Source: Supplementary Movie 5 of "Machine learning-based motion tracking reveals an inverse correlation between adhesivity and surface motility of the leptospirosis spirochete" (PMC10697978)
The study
The authors develop a machine learning-based image-processing method to follow unlabelled Leptospira interrogans, the spirochete that causes leptospirosis, on cultured kidney cells (rat NRK or dog MDCK), and use it to study bacterial motility and adhesion.

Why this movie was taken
It illustrates the last step of the image-processing workflow, tracking. Live bacteria in liquid medium over a kidney cell monolayer were filmed by dark-field microscopy at 23 °C, with no fluorescent label. The grey image is scattered light, much of it from the cultured cells. A per-pixel background model separates moving objects from the static background; segments are then cleaned up and screened by area and shape. White patches appear to be the detected segments; green marks the tracked centroids and their trajectories. Single panel. Recording was at 30 frames per second; the playback speed is not stated, and many frames in the file are repeats. No clock or scale bar; bacteria are about 5–20 µm long. Strain and kidney cell line are not stated for this movie.

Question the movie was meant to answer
Can individual unlabelled bacteria be detected and followed over the kidney cells, and what paths do they take?

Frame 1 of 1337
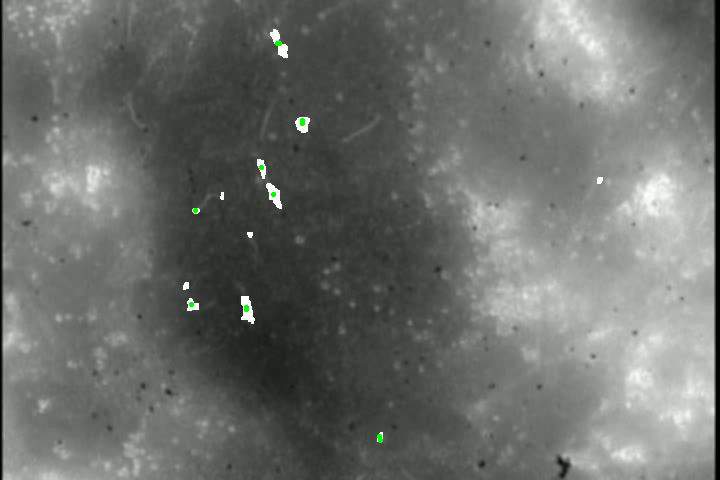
Leptospira interrogans, a thin spirochete, is sharing liquid medium with a living kidney cell monolayer, the cell type it meets when it colonises the renal tubule. From other work, each bacterium carries two periplasmic flagella, one anchored at each end and enclosed beneath the outer membrane. Their rotation bends the ends into spiral or hook shapes and rolls the helical body, driving swimming in liquid and crawling on surfaces, with reversals when the motors switch. Outer-membrane adhesins can hold the bacterium to host cells, so the experiment asks how individuals divide their time between free movement and attachment.

The kidney cells scatter light unevenly through their granular contents, and most detected bacteria lie over a weakly scattering region, perhaps partly because they are easier to detect there. Several faint, curved filaments are probably whole bacteria. One has separate detected segments at its two ends and none along its middle; since detection depends on change, its ends may be gyrating while its midbody stays in place, as in a tethered or non-translating cell. Filaments with no segment may be still, perhaps adherent. The trajectories are barely more than points, so swimming, crawling and attachment cannot yet be told apart.

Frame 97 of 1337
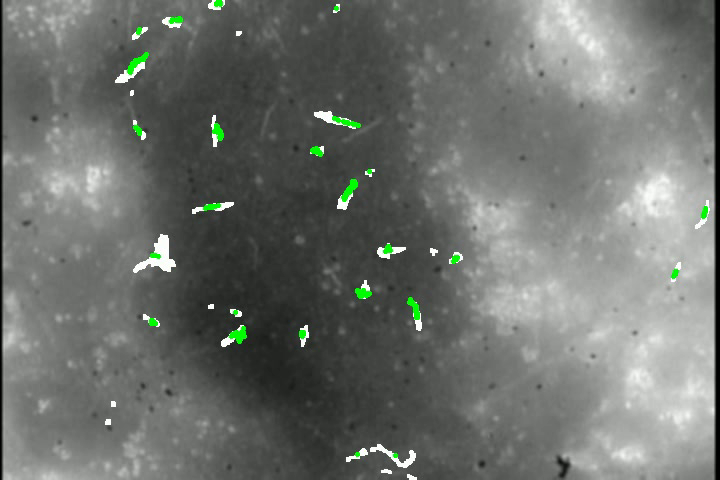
The trajectories now separate bacteria that travel from bacteria that move in place. One ran along a smooth arc from over the strongly scattering cell into the weakly scattering area, covering several body lengths without a visible reversal. It passed over a still filament near that cell's margin, the later "resident", without shifting it, and its track was restarted there. By then its body was about as sharp as the still filaments. In other work swimmers are told from attached cells by focus (PMC7419657), so this may be fast crawling, or swimming very close to the surface. Another ran nearly straight, then stopped among a group of granules. Its track vanished while its body remained there, now attached or simply stalled.

The two-ended bacterium noted earlier has stayed within about a body length while shifting and changing angle. This fits loose attachment with active flagellar motors, or short back-and-forth crawling; part of its track may reflect the centroid hopping between its ends. Several neighbours also make tangled, local trails, while three curved filaments remain still, which strengthens the adhesion reading without proving it. Detections have increased, perhaps through arrivals, renewed movement or background-model settling.

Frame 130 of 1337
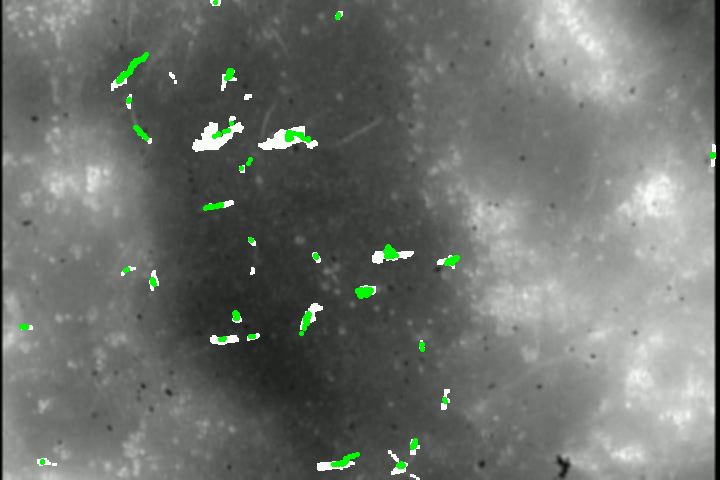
The population still divides into travelling and locally moving bacteria. The bacterium on the arc kept going in roughly the same direction and crossed a second still filament, the upright one in the weakly scattering area. The broad, branched patch formed during that crossing; its slender body emerged on the far side and the upright filament did not shift. So the encounter neither stopped the traveller nor dislodged the held cell, and any contact was weak. A second, blurred patch beside the upright filament is probably a bacterium slightly out of focus.

The short curved filament that had been still now has detected segments at both ends, with its midbody unchanged. That fits flagellar motors turning both ends of a body held to the surface, so stillness may be a pause rather than loss of motility, though a passing neighbour could also produce such brief signals. The curved bacterium along the edge of the strongly scattering cell again shows moving ends and an undetected middle.

Another bacterium seems to have left its spot toward the lower edge, its track breaking. Two others stay in place with knotted trails, consistent with tethering or frequent reversals.

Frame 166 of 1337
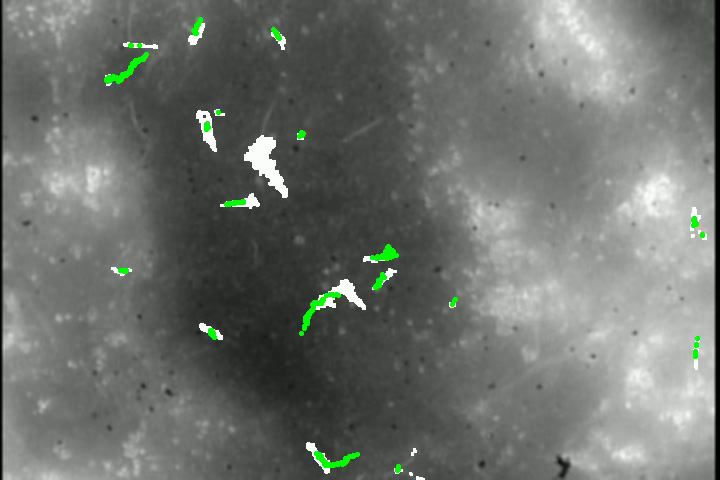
The travelling bacterium in the weakly scattering area reversed and then turned sharply. Its leading end bent into a curve as it slowed, the body backed along its old path to the upright filament's lower end, and there it folded and swung onto a steep new course. In other work *Leptospira* reverses when the gyration of its ends switches (PMC8837006), which probably happened here. Much of the merging and separating of central patches is this one body plus signal lingering where it had just been.

Attached bacteria switch between active and quiet phases while their bodies stay put. Both curved filaments whose ends were moving, one beside the strongly scattering cell and the short one in the weakly scattering area, kept flickering for a while and then lost all detection, yet both remain in place. Probably flagellar rotation slowed or paused while adhesion held, though the background model could also have absorbed small, repetitive motion.

The bacterium held among the granules became active again and slid out along its own axis just as a faint creeper arrived, so their joined outline exaggerates the creeper's turn. The one near the lower edge bent its path sharply. Bacteria also travelled over the strongly scattering cell at the far side, so movement is not confined to weakly scattering regions.

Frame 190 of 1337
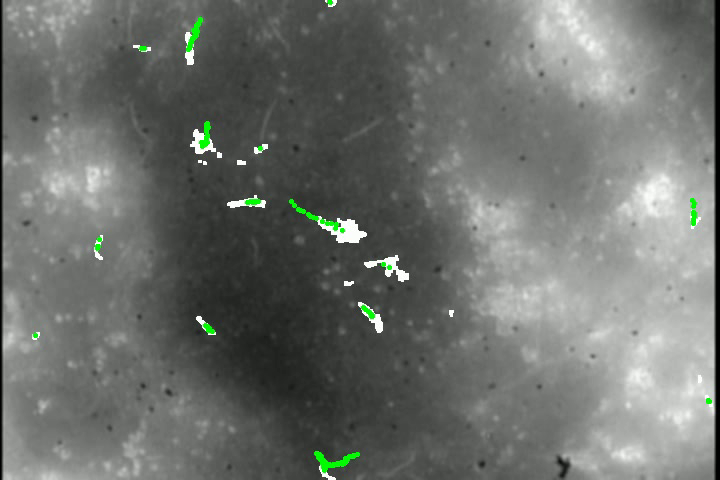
The bacterium that had just turned in the weakly scattering area ran away on its new course as an elongated body. It passed close to the two-ended bacterium, which stayed put, and travelled more than a body length before slowing and bending, perhaps reorienting or meeting more resistance at the cell surface. The signals left at its turning point shrank to flickers with no clear body beneath them, so they are probably lingering detection at a vacated spot rather than a second bacterium left behind.

The bacterium released among the granules slid about half a body length along its axis and then held again at an angle, while the faint creeper that had reached it broke into fragments and was lost. A short slide followed by renewed holding fits crawling on a grip that loosens and tightens.

The uppermost bacterium crept steadily, consistent with slow crawling. Over the strongly scattering cell opposite, another crept round a tight bend of almost a right angle, advancing about a body length.

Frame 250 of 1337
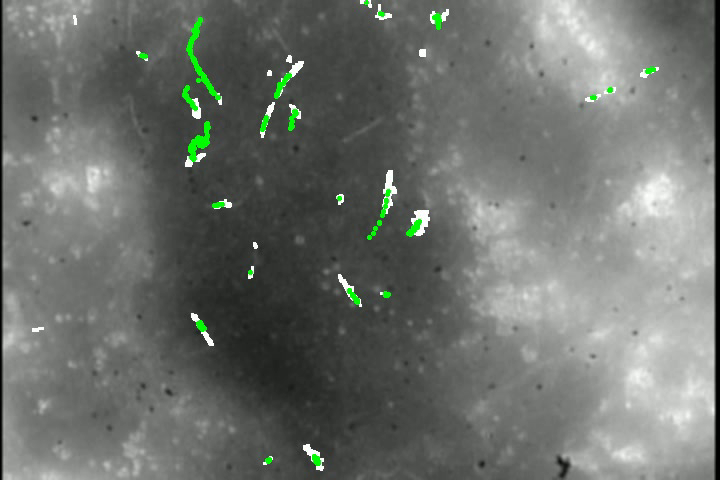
The bacterium crossing the weakly scattering area turned by stopping, reshaping and leaving on a new course. After briefly continuing forward, its body bowed, drew back slightly, curled into a hook, lengthened again and ran off at a sharp angle to its old path. Its body stays in focus throughout, so this is one bacterium reorienting, although a faint neighbour may add to the broad outline. In other work, *Leptospira* stops translating when both ends take the same shape and moves along when they differ (PMC8837006); motor switching could therefore explain the pause.

Two quiet filaments have become active again, with different results. The short one flickers at both ends while its body stays held, as expected if its motors turn against a firm grip. The upright one first showed signals at its two tips, then slid about a body length along its own axis, leaving its old place empty apart from fading signal. Here the paired tip signals mark a leading end entering new ground and a trailing end vacating the old, so two-ended detection alone does not prove gyration. Meanwhile, the uppermost bacterium kept creeping and bent its course, consistent with surface crawling.

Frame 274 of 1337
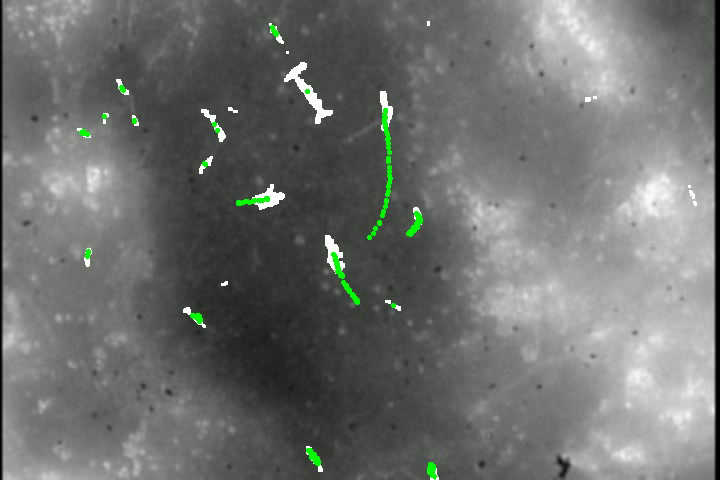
Several bacteria have gone from holding to travelling. Near the upper edge, a filament that had lain still lit up at both ends and within a few frames slid out along its axis. It ran across the upright filament that had crept up earlier; the crossbars are these two bodies overlapping, and each then separated intact, so the sharply different course belongs to the newly released cell rather than to a turn by the creeping one. A grip that had lasted since the start of the movie was therefore reversible.

The two-ended bacterium crept forward about a body length. The bacterium near the granules reshaped at its front, then lengthened and advanced. The short filament did the opposite, losing its end signals while its body stayed in place, so quiet holding persists beside release.

The bacterium that had hooked and turned kept its gently curving course, slowing somewhat, and passed the end of the still resident filament, which did not shift; that fits attachment strong enough to survive a passing neighbour.

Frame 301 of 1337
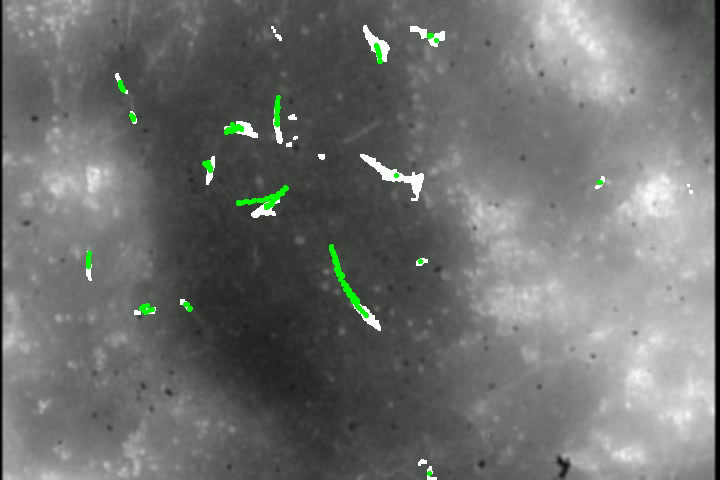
Three bacteria in the weakly scattering area reversed, backing up rather than turning their bodies around. The one near the granules stopped with a broad, forked leading end, then retraced its curved path past its earlier starting point. The two-ended bacterium crept forward, paused and backed off at a slight angle. The upright filament that had crept away slid back to almost the place it had left. In other work, *Leptospira* reverses when the spiral and hook shapes exchange ends (PMC8837006), so the old tail leads; that probably happened here. Close retracing fits crawling held to a surface, and a return to the same site suggests the surface or residual contacts guide the path.

The newly released filament ran off quickly as one elongated body, while small signals lingered at its vacated place. It passed the resident filament's end without shifting it, then apparently merged with the bacterium creeping along the neighbouring cell's margin; contact or mere overlap cannot be distinguished.

The bacterium that had turned earlier, now near the upper edge, slowed and its front broadened, perhaps beginning another reorientation.

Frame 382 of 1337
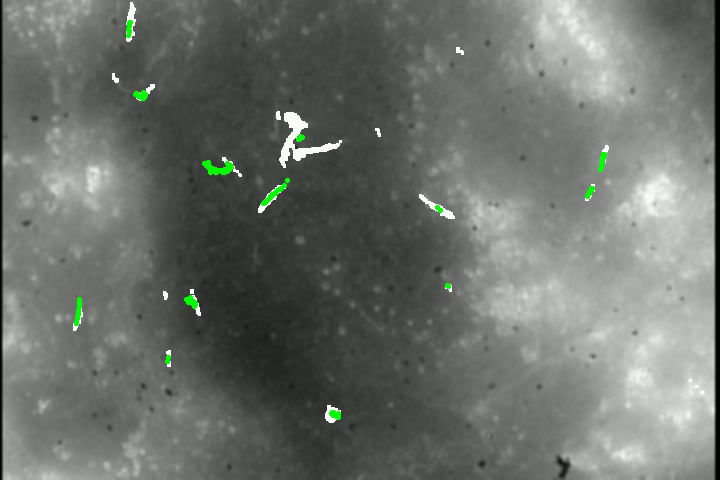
Reversible attachment explains most of this interval: bacteria alternate between holding, shuttling and travelling. Most strikingly, the resident filament, still since the start, began to slide at about frame 305 and moved one body length along its own axis in roughly 20 frames, about as fast as the free-running bacteria, then held again. It had survived two neighbours passing over or beside it, so the later release need not reflect those encounters. Segments over its old place linger without a body.

The two-ended bacterium backed away, moved forward about a body length, then backed away again along nearly the same line, as expected from crawling with motor switching. The one near the granules instead stopped, lost detection and stayed visible in place, so it has settled. After the patch at the neighbouring cell's margin split, the recently released bacterium approached the resident's old position, then reversed without turning its body and returned to the margin.

The bacterium slowing near the upper edge straightened and left view. A different one entered there, crossed several body lengths almost straight, and merged with the bodies around the upright filament; the branched patch hides whether they touched.

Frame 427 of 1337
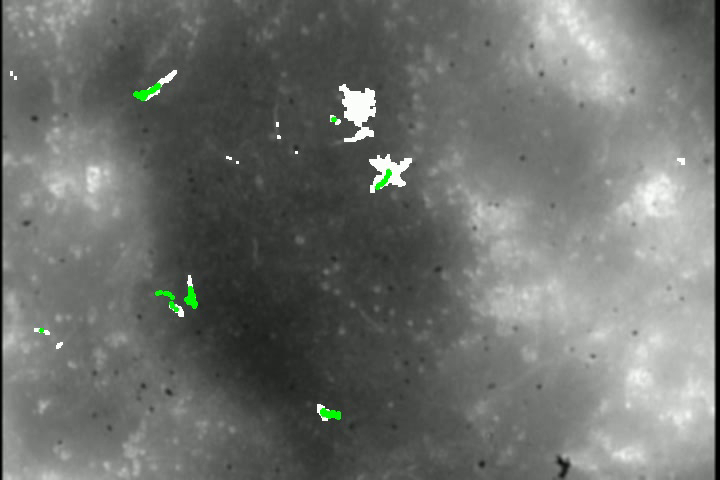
Surface-held bacteria shuttled while others passed through them. The newcomer ran down past the upright filament, crossed the two-ended bacterium, curled through a tight bend and left toward the neighbouring kidney cell along a smooth arc of more than a body length. Bending before departure fits motor-driven reorientation. It met the bacterium at that cell's margin; their joined outline went from a bent chevron to a compact cross, showing overlap and perhaps contact.

The two-ended bacterium moved the other way, crossing the resident filament, then became dim and broad, as if leaving focus or joining a faint neighbour. The resident meanwhile slid most of a body length back toward the place it had left.

The upright filament slid up along its axis and returned within about 25 frames, then showed only brief signals at its lower end. Its shifting detection therefore records a whole-body excursion as well as end activity. Such out-and-back moves along one line fit frequent reversal during crawling, as seen on kidney cells in other work (PMC7419657).

The filament at the opposite cell's edge lengthened, advanced slightly, then stayed put. Several other tracks ended, so attachment, stillness and loss of focus cannot be separated there.

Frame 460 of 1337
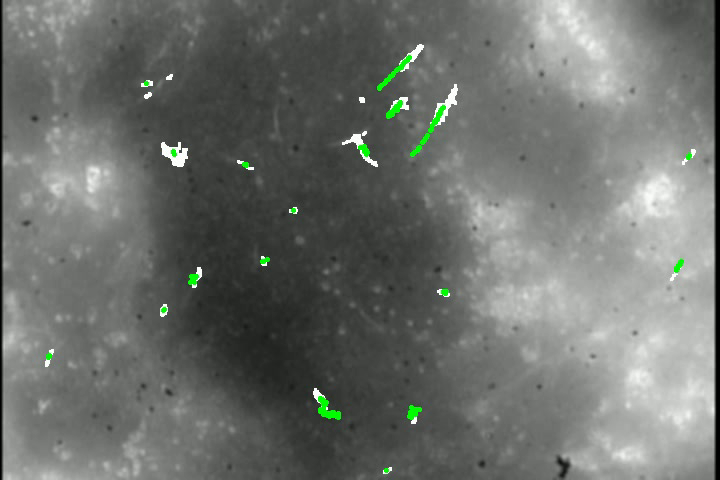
The crowded patches have broken up into individuals with different behaviours, so they were largely overlapping bacteria and lingering signal rather than single gyrating cells, and any contact was too weak to hold them together. The cross at the neighbouring cell's margin split in two. The newcomer ran more than a body length along that margin in a gentle curve, and the two-ended bacterium left the upper patch on a nearly straight, roughly parallel course, both without visible reversal. A third, between them, only crept, while one beside it advanced and then lost detection.

The other partner at the margin backed up until its end lay across the resident filament. The forked end is therefore two crossing bodies, not a single bent, motor-driven tip, and the resident kept its place beneath the visitor.

The short filament in the weakly scattering area flickers near both ends, first at the upper and later at the lower, as if its motors restarted while its grip held. The filament at the opposite cell's edge did the reverse, fading to fragments while its body stayed visible. The one near the lower edge turned sharply and crept away, consistent with crawling.

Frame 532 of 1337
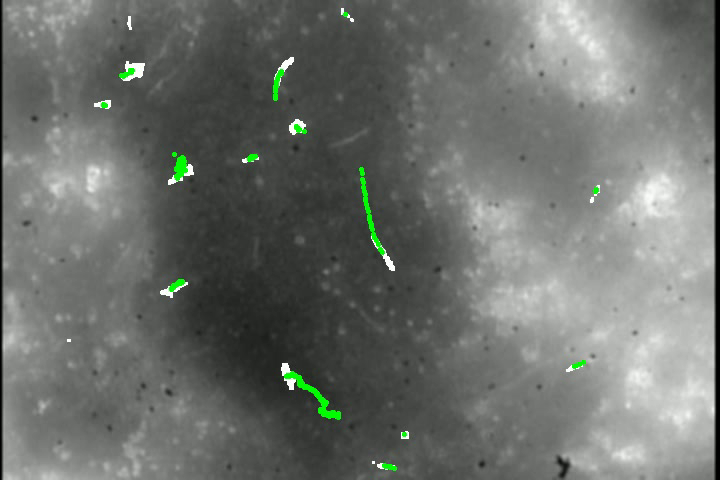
Two bacteria left their holding sites while others stayed behind, so attachment is reversible and differs between neighbours. At the margin of the neighbouring kidney cell, the visiting body shuttled slightly up and back across the resident filament, forming a cross, then travelled several body lengths away in a gentle curve. The resident remained, one end flickering and its shape changing, so their contact, if any, did not hold.

The upright filament, quiet for tens of frames, showed a brief signal near its lower end, became detectable along its length almost at once, then slid forward and curved away from its old place. With so little warning, tip activity and the start of sliding are hardly separable, so either renewed motor torque or a loosening grip could have released it. The short filament below flickered, its upper end lengthening and shortening while its lower end stayed fixed. That is the clearest sign here of a held body with one mobile end.

The two parallel travellers converged at the upper edge and left view. The bacterium near the lower edge kept creeping slowly along a wavering path, its leading end broad and bent, consistent with surface crawling.

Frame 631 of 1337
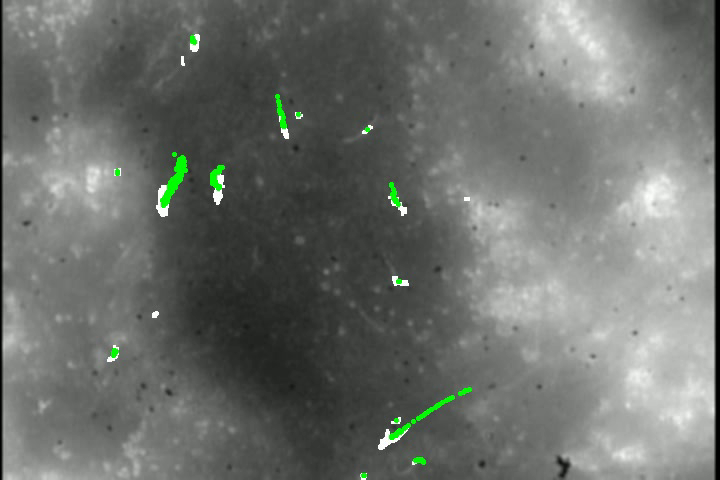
Travel gives way to holding, and two bacteria show it. The one that had left the neighbouring cell's margin stopped after a short further advance. Detection then withdrew from its whole length toward its lower end and almost vanished, while its body stayed in place. Later, that end became detectable again. It probably re-adhered with one end still able to turn, though stalled motility without adhesion could look similar. The upright filament paused at the end of its excursion, then slid back along its axis to nearly its old position, once more reusing the same site.

Another bacterium ran several body lengths off the strongly scattering kidney cell, curving toward the lower edge, then slowed as its leading end broadened. A neighbour lies close, so reorientation, surface contact and overlap all remain possible.

In the weakly scattering area near the opposite cell, one body pivoted from roughly horizontal to nearly upright with little net travel, consistent with partial attachment, while the bacterium beside it crept steadily. The resident filament briefly merged into a chevron with a visitor, then remained in place with its upper end flickering: its grip outlasted the encounter. The long-tracked crawler near the lower edge was lost, through stillness or defocus.

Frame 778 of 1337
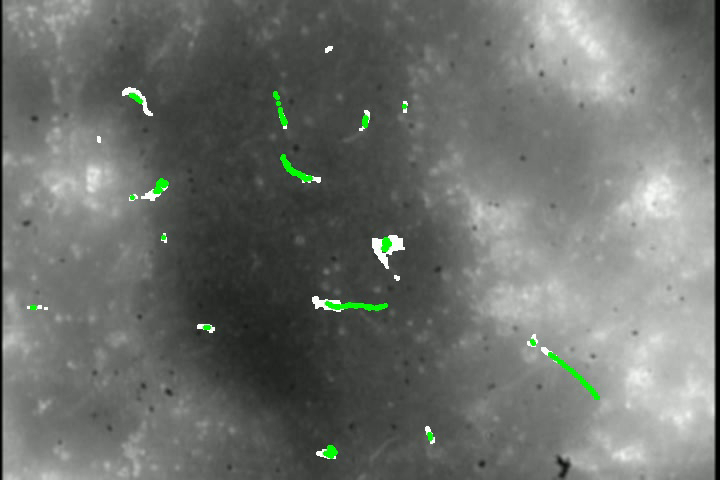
Travel again gives way to holding near the lower edge. The bacterium that had slowed there crept a little further, then lost detection. A faint filament now lies where it stopped, so it probably settled with its motors quiet or nearly so; surface contact now seems likelier than reorientation.

Two long-held bacteria made round trips. The resident filament slid about a body length along its axis and was back within about 30 frames, after which its upper end flickered while its body stayed put. The upright filament slid up, rested there and returned near frame 755. Their speed and retraced lines fit crawling with reversals, so holding a site and leaving it briefly are parts of one behaviour.

The bacterium that had settled after leaving the margin flickered at both ends around a still, curved middle. A neighbour crept steadily past it for more than two body lengths, its leading end broad. Another bent its path through nearly a right angle as it crept. A faster one crossed the strongly scattering cell almost straight.

The filament beside the opposite cell slid a short way, curled into a hook, then opened into an arch with little net travel, as expected of a body bending on a local grip. A broad patch appeared abruptly above the settled bacterium and probably contains overlapping bodies.

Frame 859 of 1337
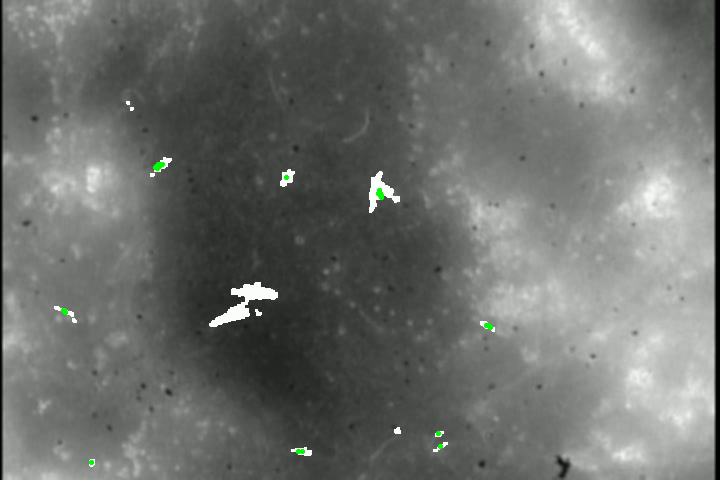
Paired crawling and renewed holding dominate this interval. The broad patch below the resident filament opened into a V and then two elongated bodies, confirming that it held at least two bacteria. One is the bacterium that had settled there, which slid out along its axis and so ended its hold. They crept nearly parallel for more than a body length before meeting again in a chevron, so any earlier contact was weak. The resident lost its end signals but kept its place, fitting adhesion that outlasts flagellar activity. The upright filament slid up once more and then rested quietly.

The crawler coming from the margin advanced slowly without reversing. Ahead of it, a bacterium first moving only at separated points became detectable along its whole length and advanced, probably as its grip loosened. The two then drew together, although overlap need not mean contact.

The fast bacterium slowed abruptly at the strongly scattering cell's edge and crept before its signal broke, as expected on firmer surface contact. The settled filament near the lower edge stayed put with a flicker at its upper end, strengthening the attachment reading. The arch beside the opposite cell curled back into a hook and faded while still visible, again suggesting local bending, then quiet.

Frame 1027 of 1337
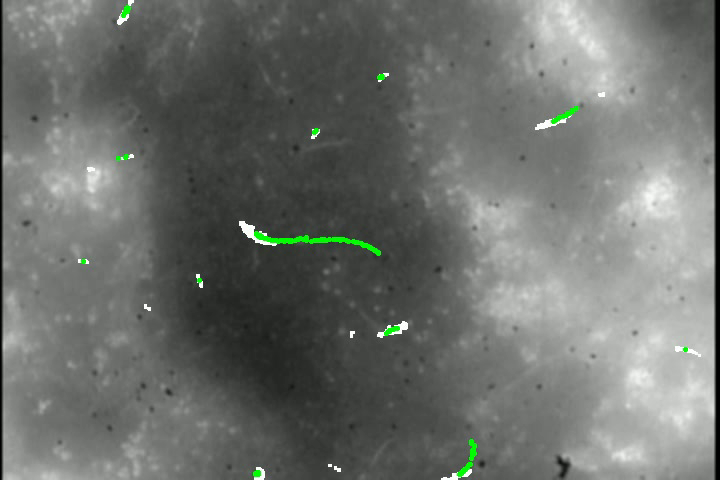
Release, pausing and resumed travel appear in one bacterium. It ran straight from the strongly scattering cell's margin into the weakly scattering area, then slowed almost to a stop with signals only near its ends. The same body, visible throughout, then crept on for several body lengths and slowed again as its leading end broadened and bent. It moved at roughly a third of the pace of the fastest bacteria, so loose surface contact with motors still turning could explain both pause and progress.

The creeping pair merged, separated into two aligned segments and lost detection, but a faint body stayed where they stopped; one later crept briefly. At the neighbouring cell's margin, one of the paired bacteria followed a smooth bend onto the strongly scattering cell and lost detection while still faintly visible, so it probably settled.

After a quiet spell, the resident filament slid a body length along its axis within about 15 frames and stayed at its new place. No end activity preceded the slide, so release can be as sudden as the motion itself. The upright filament bent forward from its rest and returned. By contrast, the settled filament near the lower edge keeps its place, its shape flexing at times, so its grip persists.

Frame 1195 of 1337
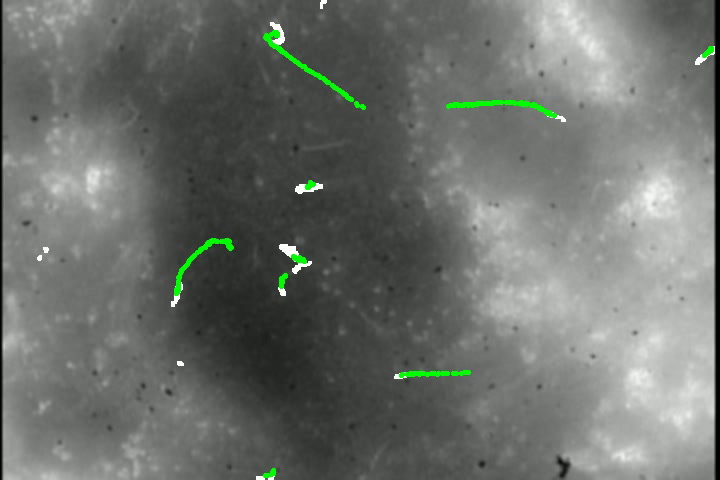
Several bacteria now convert travel into pauses, reversals and turns. The bacterium that had slowed in the weakly scattering area lost most of its signal, then backed along its path without turning its body and veered toward the granules, as expected if its motors switched. Its new leading end curled upward, then it reversed again and met a bacterium coming the other way. Their arched patch later split in two, so any contact did not hold. Near where it had paused, a dimmer, separate bacterium went from scattered signals to a compact body that ran off in an arc and slowed along the strongly scattering cell's margin.

At the neighbouring cell's margin, an incoming bacterium merged with others, and two bodies left in nearly opposite directions. One may be the incomer reversing, but an exchange of identities is possible. The faster one ran straight, stopped and curled into a hook, consistent with motor-driven bending or local attachment.

The resident filament shifted slightly along its axis and came back. The short filament, the one near the lower edge and the one settled by the granules stayed put, so quiet holding persists beside active neighbours.

